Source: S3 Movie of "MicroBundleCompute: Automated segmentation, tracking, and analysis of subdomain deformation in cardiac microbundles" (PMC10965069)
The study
The authors present software that tracks natural image texture in movies of beating engineered heart tissue and computes displacement and strain across it.

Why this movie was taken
It is an example software output, Example 9 of the "Type 1" data. A microbundle of human iPSC-derived cardiomyocytes and ventricular cardiac fibroblasts in Matrigel/fibrin is held between two PDMS pillars with spherical caps. It was filmed 5-7 days after seeding (4x objective, 37°C); probably brightfield, as are all but one of the dataset's movies. There is no fluorescent marker. Each dot in the 3 x 5 grid is one tissue subdomain, coloured by its average Green-Lagrange strain Ecc along the horizontal image axis, relative to the first frame of the current beat. Negative is shortening, positive is lengthening; zero is mid-blue, white is about -0.015 and red is the most negative. Images are rotated to align the tissue. The title prints frame and beat number (frames 30-182, beats 0-5; Type 1 movies were acquired at 30 Hz). No scale bar.

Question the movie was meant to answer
How does horizontal strain vary across the tissue and over time during beats?

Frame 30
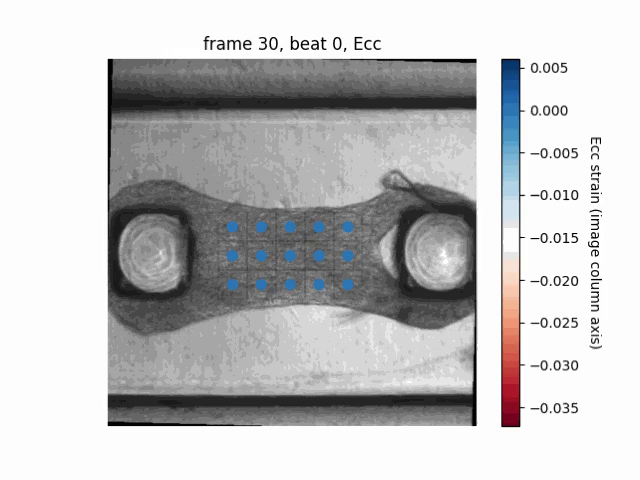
The tissue is a miniature strip of human heart muscle, at rest between beats. Cardiomyocytes derived from iPSCs supply the force, while ventricular fibroblasts remodel the Matrigel/fibrin gel. In tissues of this kind, cell traction compacts the gel and pulls it taut between the anchors, which would explain the narrow waist, the flared ends wrapped around the two PDMS pillars, and the fine lengthwise grain that suggests cells and matrix lie along the pillar-to-pillar axis. The spherical caps probably keep the tissue from slipping off.

In cardiomyocytes generally, an action potential spreads through gap junctions, calcium enters and triggers more release from the sarcoplasmic reticulum, and calcium on troponin lets myosin pull on actin. Calcium removal then ends the contraction, and the bent pillars and stretched matrix help restore length. The experiment asks whether all regions shorten equally along this axis, or whether stronger regions stretch weaker ones.

All 15 subdomains read zero strain, but they must, because this frame is the reference for beat 0. Zero therefore means no change in length yet; it does not mean the tissue is free of tension. A single still cannot show cell-level relaxation, though a beat's starting frame should fall near diastole.

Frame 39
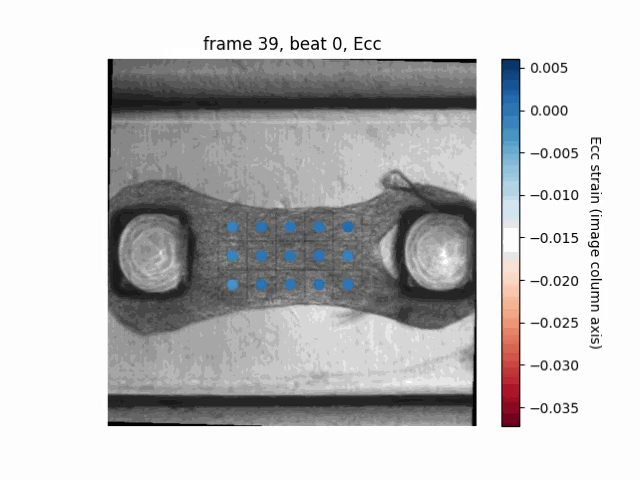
The tissue stays in diastole for most of this interval, then probably begins to contract at its end. For about 0.27 s (eight frames at 30 Hz) the subdomains stay within roughly 0.002 of zero, with small scattered differences that look like tracking noise. This supports the earlier reading that the beat's reference frame falls near rest.

At frame 39 the lower-row subdomain nearest the pillar without the bright gap beside it turns slightly negative, to about -0.003. This is just beyond the resting scatter. The two subdomains across the strip from it also turn negative, but only to about -0.001, no more than the noise, and neither pillar has moved yet. Cardiomyocytes in that corner are probably starting to cycle cross-bridges as calcium rises, while the rest of the grid has barely changed length, but one frame cannot prove it.

This end need not be the pacemaker site. In engineered heart tissue, excitation could cross a strip this small within about one frame, so stronger or less restrained cells could also shorten measurably first.

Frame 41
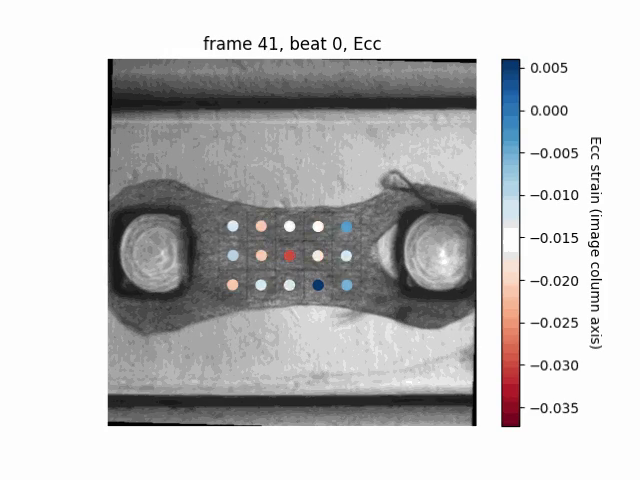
The tissue is now in rapid contraction. Within two frames (about 0.07 s) nearly every subdomain shortens, confirming that the small change at frame 39 was probably the start of the beat. Such near-simultaneous shortening fits electrically coupled cardiomyocytes cycling cross-bridges as calcium rises, and both pillar caps shift slightly inward under the load.

Shortening is uneven. The centre goes from about zero to -0.015, then -0.030 (about 0.45 per second), overtaking the end that moved first, so early onset did not predict the greatest shortening. The end beside the gap lags, at about -0.004 to -0.012.

One lower-row subdomain next to that end instead lengthens, to roughly +0.006. Because this grows over both frames, it is probably real: stronger neighbours in series stretch a region with fewer or weaker cardiomyocytes, more passive matrix, or later activation. Late activation would predict that it shortens later in the beat.

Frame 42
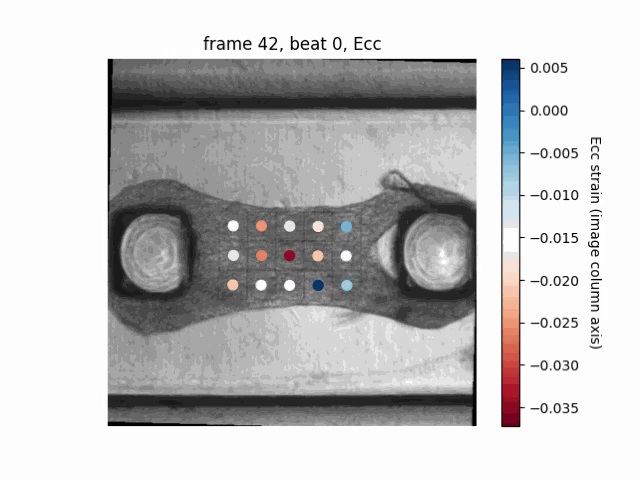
The tissue is still contracting but probably nearing peak shortening. In this one frame (about 0.03 s) nearly every subdomain that is shortening holds or adds to it, yet the centre adds only about 0.005, from -0.030 to roughly -0.035, after gaining about 0.015 in the previous frame. The cardiomyocytes are probably slowing because bending pillars and deformed matrix raise the load, and myosin shortens more slowly against higher load. Calcium may also be near or past its peak, but strain alone cannot separate these causes.

Regions do not slow together. The lower corner of the end that moved first has already levelled off near -0.021, while the subdomain midway across that end is still gaining, from about -0.009 to -0.013, as much in this frame as the far stronger centre. The end beside the gap also shortens more, though its outer rows reach only -0.006 to -0.008.

The lengthened subdomain stays near +0.006 while its neighbours shorten, which fits a weak or passive region being held stretched. Late activation remains possible, but it has not begun to shorten yet; it sits at the scale's limit, so a slight further stretch could be hidden.

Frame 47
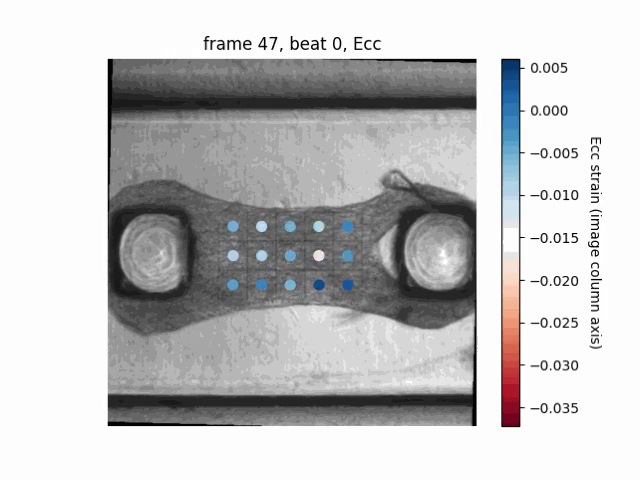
The tissue passes peak contraction and relaxes, fastest in the last two frames. The centre peaks near -0.037 at frame 43, stays close through frame 44, then lengthens to about -0.029, -0.015 and -0.005, at up to about 0.4 per second, nearly as fast as it shortened. SERCA and sodium-calcium exchange are probably clearing calcium, so cross-bridges detach while the bent pillars and deformed matrix pull the tissue back out. Both pillar caps were drawn inward, the one away from the gap about twice as far, and both have now returned about two-thirds of the way. Tissue pulling on two pillars should load both about equally, so the difference probably comes from how high it sits on each pillar or from pillar stiffness (tissue height is known to change bending, PMC12683227).

Relaxation is as uneven as contraction. Parts of the lower row lengthen from frame 43, whereas the middle-row subdomain between the centre and the gap end still holds about -0.017, probably through slower calcium removal or cross-bridge detachment. The lower corner at the gap end passes zero to roughly +0.003, perhaps stretched by regions still holding tension.

The lengthened subdomain never shortens and only eases to about +0.004, making late activation less likely and a weak or passive region more likely.

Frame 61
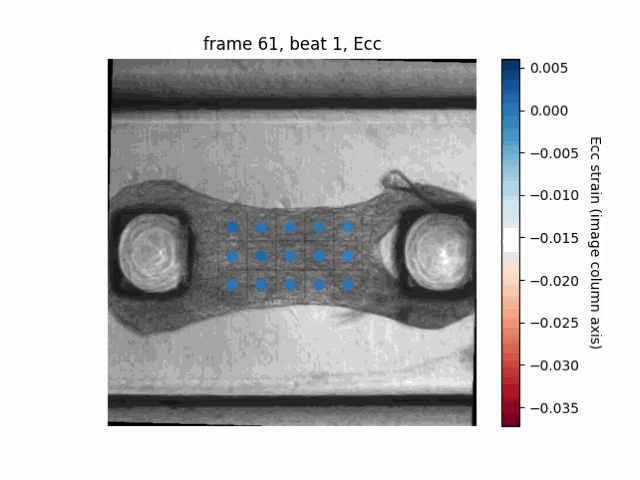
The tissue completes relaxation and rests in diastole. By frame 49, about 0.07 s on, most subdomains are within roughly 0.003 of zero, and both pillar caps are almost back at their resting positions as their load falls. The slow middle-row subdomain near the gap end catches up, from about -0.017 to -0.003, so its delay was brief. Most cross-bridges have probably detached as cytosolic calcium fell.

The stretched lower-row subdomain returns to about zero as its neighbours relax, supporting passive stretch rather than late contraction.

Recovery is not quite uniform: one upper-row subdomain still reads about -0.005 at frame 54 and the lower gap-end corner about +0.002, either residual deformation or tracking drift. Both vanish when beat 1 resets the reference at frame 55, so that is not further relaxation.

The tissue then stays near zero through frame 61. The two beat starts, 25 frames apart, suggest roughly 70 beats per minute, with over half of each cycle at rest.

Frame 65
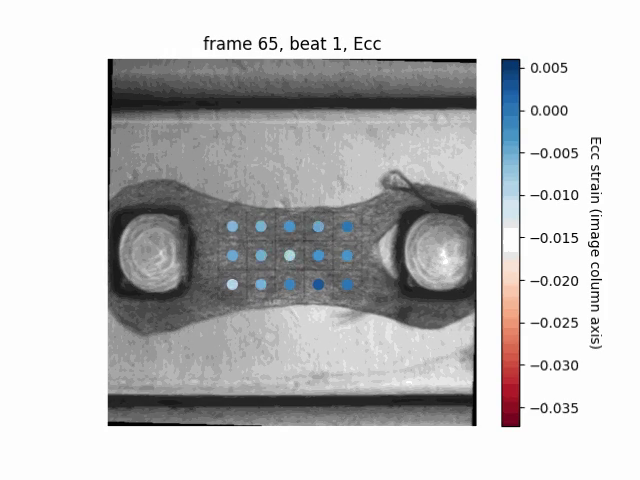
The tissue rests in diastole for three more frames, then begins its second contraction within a single frame. Through frame 64 all subdomains stay close to zero. At frame 65 most shorten together, as expected if an action potential has spread through coupled cardiomyocytes and rising calcium has started cross-bridge cycling.

The regional pattern of beat 0 largely returns. The lower corner at the end away from the gap and the centre have shortened equally, to about -0.009, but the corner is further through its own contraction: about 40% of its beat 0 peak against a quarter for the centre. The gap end has barely shortened. Recurrence after the reference reset argues against random tracking noise and for stable differences in cell strength, stiffness or activation time, which one frame cannot separate.

The weak lower-row subdomain lengthens to about +0.003 in the same frame as its neighbours shorten, further supporting passive stretch in series.

Shortening first shows about 26 frames after its first sign in beat 0, consistent with the earlier estimate of roughly 70 beats per minute.

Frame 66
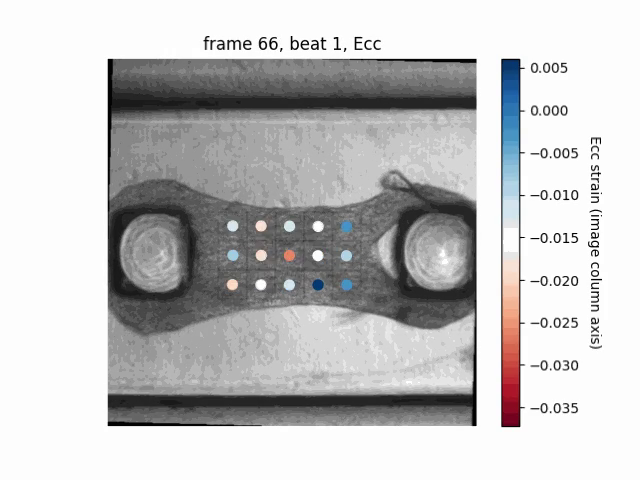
The tissue is now in the fast phase of its second contraction. In this one frame (about 0.03 s) the centre goes from about -0.009 to -0.026, roughly 0.5 per second, close to its fastest shortening in beat 0. The cardiomyocytes probably receive a similar calcium rise each beat and pull against the same matrix and pillars; both pillar caps move inward, the one away from the gap about twice as far.

The upper and middle subdomains between the centre and the gap end reach about -0.015, gaining roughly as much as those on the other side of the centre. They therefore start behind but do not shorten more slowly, which fits slightly later activation, or slack taken up first, better than weak cells. The outermost gap-end rows differ: they reach only about -0.003, perhaps because they have fewer contractile cells or are held by the pillar.

The weak lower-row subdomain stretches from about +0.003 to +0.006 as its neighbours pull, repeating beat 0.

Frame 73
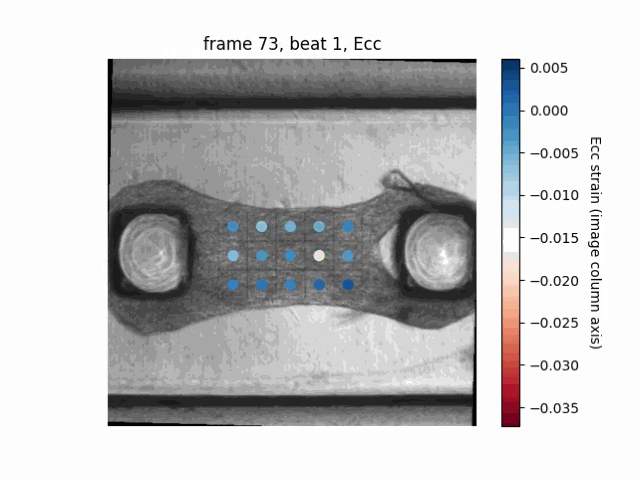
The tissue completes its second contraction and is now nearly relaxed. The centre shortens to about -0.037 by frame 68, matching beat 0's peak, then passes through -0.020 and -0.009 to about -0.002, at roughly 0.3 per second. Cross-bridges are probably detaching as calcium is cleared, while elastic recoil of the pillars and matrix restores length; both pillar caps move outward, about four-fifths of the way to rest.

Relaxation is uneven in the same way as before. The lower row lets go first, whereas the middle-row subdomain between the centre and the gap end eases only from about -0.023 to -0.017. It started shortening barely later than the centre, so late activation alone poorly explains this delay; slower local calcium removal or detachment fits better. As neighbours yield, cells still active there could also hold their shortening against less resistance.

The lower gap-end corner again overshoots, to about +0.003, while the weak subdomain recoils from +0.006 to about +0.002 as its row relaxes.

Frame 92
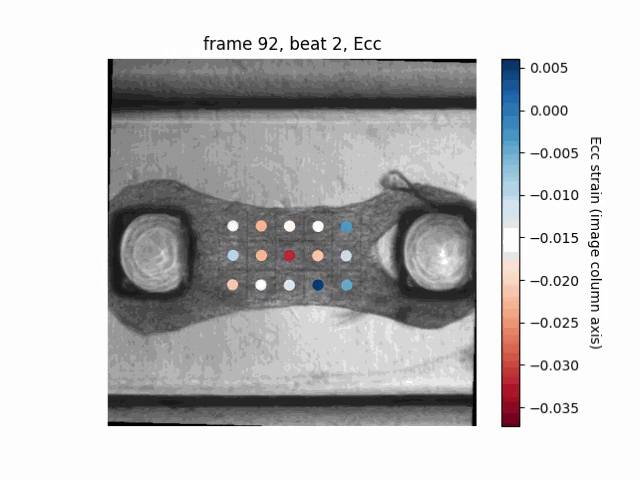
The tissue finishes relaxing, rests in diastole, then contracts a third time. The slow middle-row subdomain lengthens from about -0.017 to -0.005 by frame 76, again catching up within about 0.1 s. Its delay is therefore brief and repeatable, as expected if calcium removal or cross-bridge detachment is locally slower. One upper-row subdomain still reads about -0.004 at frame 79, much as one did late in beat 0. Recurrence points to slow recovery or a systematic tracking bias rather than random drift, but the beat 2 reset by frame 82 hides its fate.

The tissue stays near zero through frame 89. By frame 92 the centre has shortened to about -0.031 and the gap end to only -0.004 to -0.012, closely matching frame 41. Two beats in 51 frames keeps the rhythm near 70 per minute, suggesting regular activation.

The weak subdomain is stretched to about +0.006 for a third beat, so it is consistently overpowered rather than occasionally failing to activate.

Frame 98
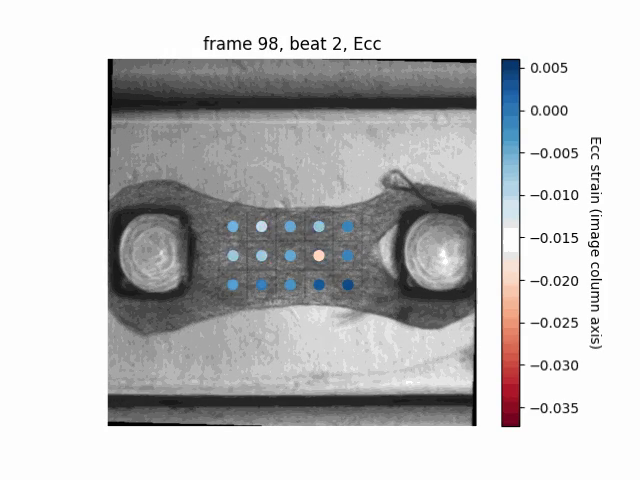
The tissue peaks in its third contraction and then relaxes in the same regional order as before. The centre reaches about -0.036 at frames 93-94, eases by frame 95, then lengthens through -0.028 and -0.015 to about -0.005, at up to 0.4 per second. Cross-bridges are probably detaching as calcium is cleared, and recoil of the pillars and matrix carries both pillar caps outward.

The lower row lets go by frame 95, but the slow middle-row subdomain near the gap end stays near -0.025 until then and still holds -0.020. Its neighbours in series carry roughly similar tension, so a simple fall in load should not leave it alone shortened; lingering cross-bridges explain this better. Slow relaxation is not confined to one spot: an upper-row subdomain on the other side of the centre still reads about -0.010, and the midway region at the end away from the gap holds -0.008, about two-thirds of its small peak.

The lower gap-end corner overshoots to about +0.004 for a third time, consistent with being pulled by cells still active, while the weak subdomain recoils to roughly +0.003.

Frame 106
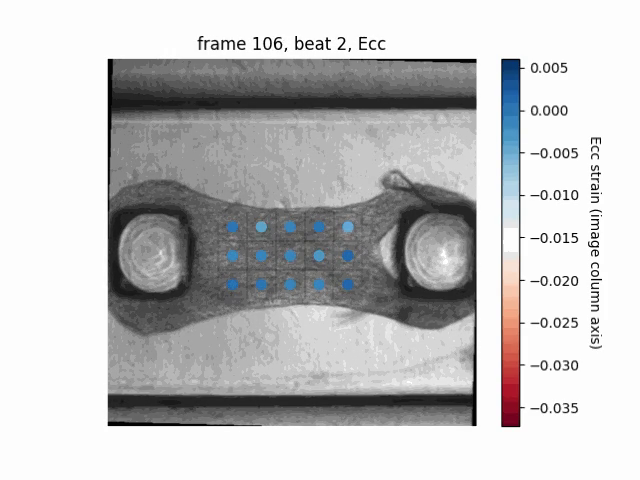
The tissue completes its third relaxation and returns to diastole, mostly within three frames (about 0.1 s). The slow middle-row subdomain near the gap end lengthens from about -0.020 to -0.013 and then -0.007 by frame 100, then creeps to about -0.003. Its lingering cross-bridges have therefore probably mostly detached, with elastic recoil finishing the job. The weak lower-row subdomain is back near zero by frame 99, before that neighbour fully relaxes.

Two upper-row regions do not return to zero. The one on the other side of the centre eases from about -0.010, then holds near -0.005 from frame 100. Such a plateau fits a tracking offset or sluggish matrix recoil better than slow calcium clearance, which should keep decaying.

The upper gap-end corner instead drifts from about -0.001 to -0.005 while nearly everything else relaxes. This is too slow and isolated to suggest a new contraction, and both pillar caps are already at rest; its matrix may be settling as the pull from neighbours fades, or tracking may be drifting.

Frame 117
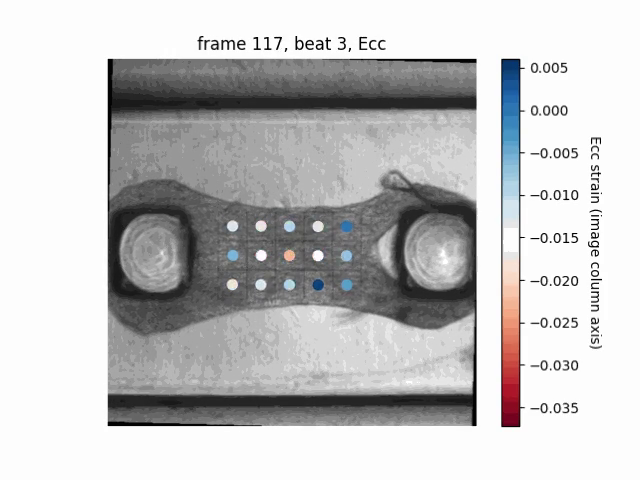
The tissue rests in diastole, then starts its fourth contraction. Every subdomain stays near zero through frame 115; shortening first shows at frame 116, equally in the centre and the lower corner away from the gap (about -0.005), and by frame 117 the centre has reached about -0.023. Calcium has probably risen and engaged cross-bridges across the coupled cardiomyocytes, and both pillar caps move inward, the one away from the gap further. The state resembles frame 66, 51 frames earlier, so activation remains regular at about 70 per minute.

The end away from the gap is itself uneven: its lower corner reaches about -0.018, but the subdomain midway across only -0.006. That midway region also trailed early in beat 0, so its cells may activate later or shorten against more resistance.

The weak lower-row subdomain is already stretched to between +0.004 and +0.005, well before the centre's usual peak. The upper gap-end corner stays near zero, as expected if it has few contractile cells. Its earlier drift did not continue after the beat 3 reset, which argues against ongoing matrix settling.

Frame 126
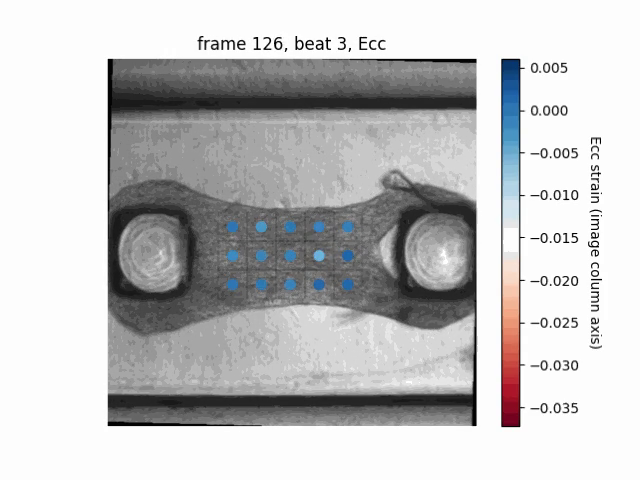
The tissue peaks in its fourth contraction and relaxes almost completely. The centre shortens from about -0.023 to -0.036 by frame 120, then lengthens through -0.024 and -0.012 to -0.002 by frame 124, at roughly 0.3-0.4 per second. Cross-bridges are probably detaching as calcium is cleared, while pillars and matrix recoil; both pillar caps move outward.

The slow middle-row subdomain is as shortened as the centre at frame 122, near -0.023, but then lengthens only about a third as fast. This separates it by relaxation rate rather than peak shortening, again fitting locally prolonged cross-bridge activity. As it holds about -0.005 at frame 126, the gap-end subdomain beside it reads slightly positive, perhaps stretched by it.

The midway region at the end away from the gap peaks near only -0.012, less than its neighbours. Late activation alone therefore does not explain its deficit; weaker cells or greater restraint fit better. It also relaxes late, still holding half its peak at frame 124, when the centre is almost relaxed. The weak lower-row subdomain recoils from +0.006 to about +0.001.

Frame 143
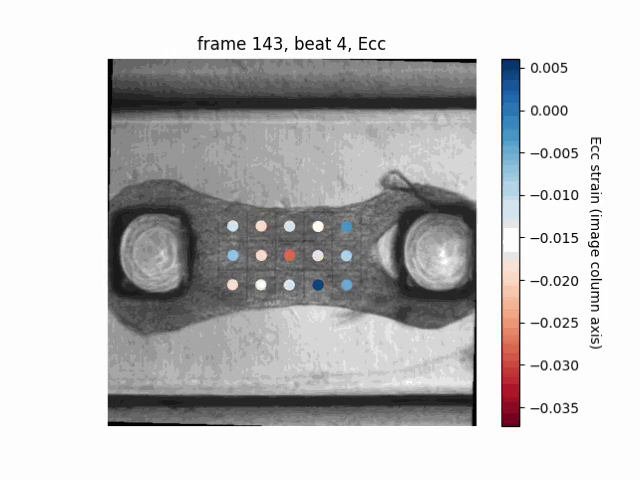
The tissue finishes relaxing, rests in diastole, then begins a fifth contraction. The slow middle-row subdomain near the gap end eases only from about -0.005 to -0.003 by frame 129, a slow tail that could be its last cross-bridges detaching or sluggish matrix recoil. The upper-row subdomain across the centre again holds near -0.003, until the beat 4 reset at frame 132 removes both readings.

After resting near zero through frame 141, the coupled cardiomyocytes shorten nearly everywhere from frame 142, and both pillar caps shift inward. Activation remains regular: at frame 143 the centre reads about -0.028, between its values 26 and 51 frames earlier.

Frame 143 therefore probably falls slightly later in its beat than frame 117 did. The lower corner away from the gap is still shortening fast, from about -0.009 to -0.018 in this frame, while the centre goes from -0.010 to -0.028. The weak lower-row subdomain is again stretched, to between +0.004 and +0.005, so the same region is overpowered for a fifth beat.

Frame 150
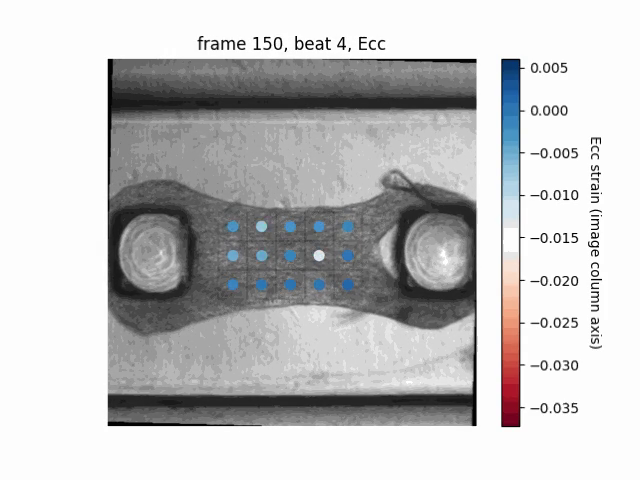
The tissue peaks in its fifth contraction and relaxes most of the way. The centre shortens from about -0.028 to -0.036 by frame 145, barely changes at frame 146, then lengthens through -0.020 and -0.008 to -0.001, at about 0.3 per second. Calcium removal and cross-bridge detachment are probably letting the pillars and matrix recoil, and both pillar caps move outward.

The centre and the slow middle-row subdomain are about equally shortened at frame 148, near -0.020, yet the latter still holds about -0.012 at frame 150. This again points to locally prolonged cross-bridge activity, although load carried by neighbouring rows could contribute.

Relaxation also differs across the strip's width: the lower row is within about 0.002 of zero, while an upper-row subdomain still holds about -0.007. The weak lower-row subdomain recoils from about +0.004 to about zero.

The lower corner away from the gap peaks at about -0.023 at frame 144, a frame before the centre, so it runs slightly ahead through its contraction.

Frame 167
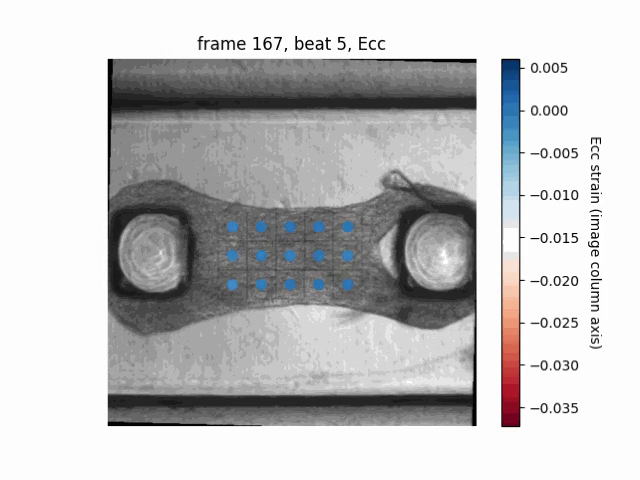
The tissue completes its fifth relaxation, rests in diastole, then probably starts a sixth contraction. The slow middle-row subdomain lengthens from about -0.012 to -0.003 by frame 153, as expected if its remaining cross-bridges detach, and is near -0.001 by frame 156. The upper-row subdomain across the centre instead holds near -0.004 to -0.005, again favouring matrix lag or tracking offset over lingering calcium.

The middle gap-end subdomain still reads about +0.002 at frame 156, although its slow neighbour has nearly relaxed. Stretch by that neighbour, suggested at frame 126, therefore cannot be the whole explanation. The upper gap-end corner reads only about -0.002, less than half its drift in beat 2, so that offset varies from beat to beat.

After the beat 5 reset, all regions stay near zero until frame 167, when the end away from the gap turns slightly negative, to about -0.002 in its lower corner. This resembles frame 39, five cycles of about 25.6 frames earlier, so cardiomyocytes there are probably beginning cross-bridge cycling on a steady rhythm near 70 per minute.

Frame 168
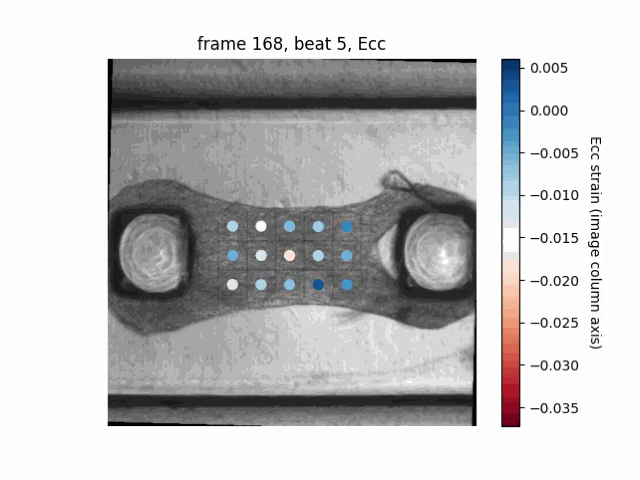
The tissue commits to its sixth contraction within this one frame (about 0.03 s), confirming that the faint shortening at frame 167 was its onset. Fourteen of the 15 subdomains now shorten, as expected if an action potential has already spread through the coupled cardiomyocytes and calcium is engaging cross-bridges. Both pillar caps move inward as they take the load, the one away from the gap about twice as far.

The centre goes from about zero to -0.018, roughly 0.5 per second, passing the lower corner that led (now about -0.014). Early onset and shortening speed are therefore separate local properties, the second probably set by cell density, alignment or restraint. The centre's neighbours across the strip reach only about -0.007, so strength also varies across its width.

The slow-relaxing middle-row subdomain reaches about -0.009, half the centre's value, and the gap end -0.001 to -0.005.

The weak lower-row subdomain stretches to about +0.003 with no visible delay, again fitting passive pull by its neighbours.

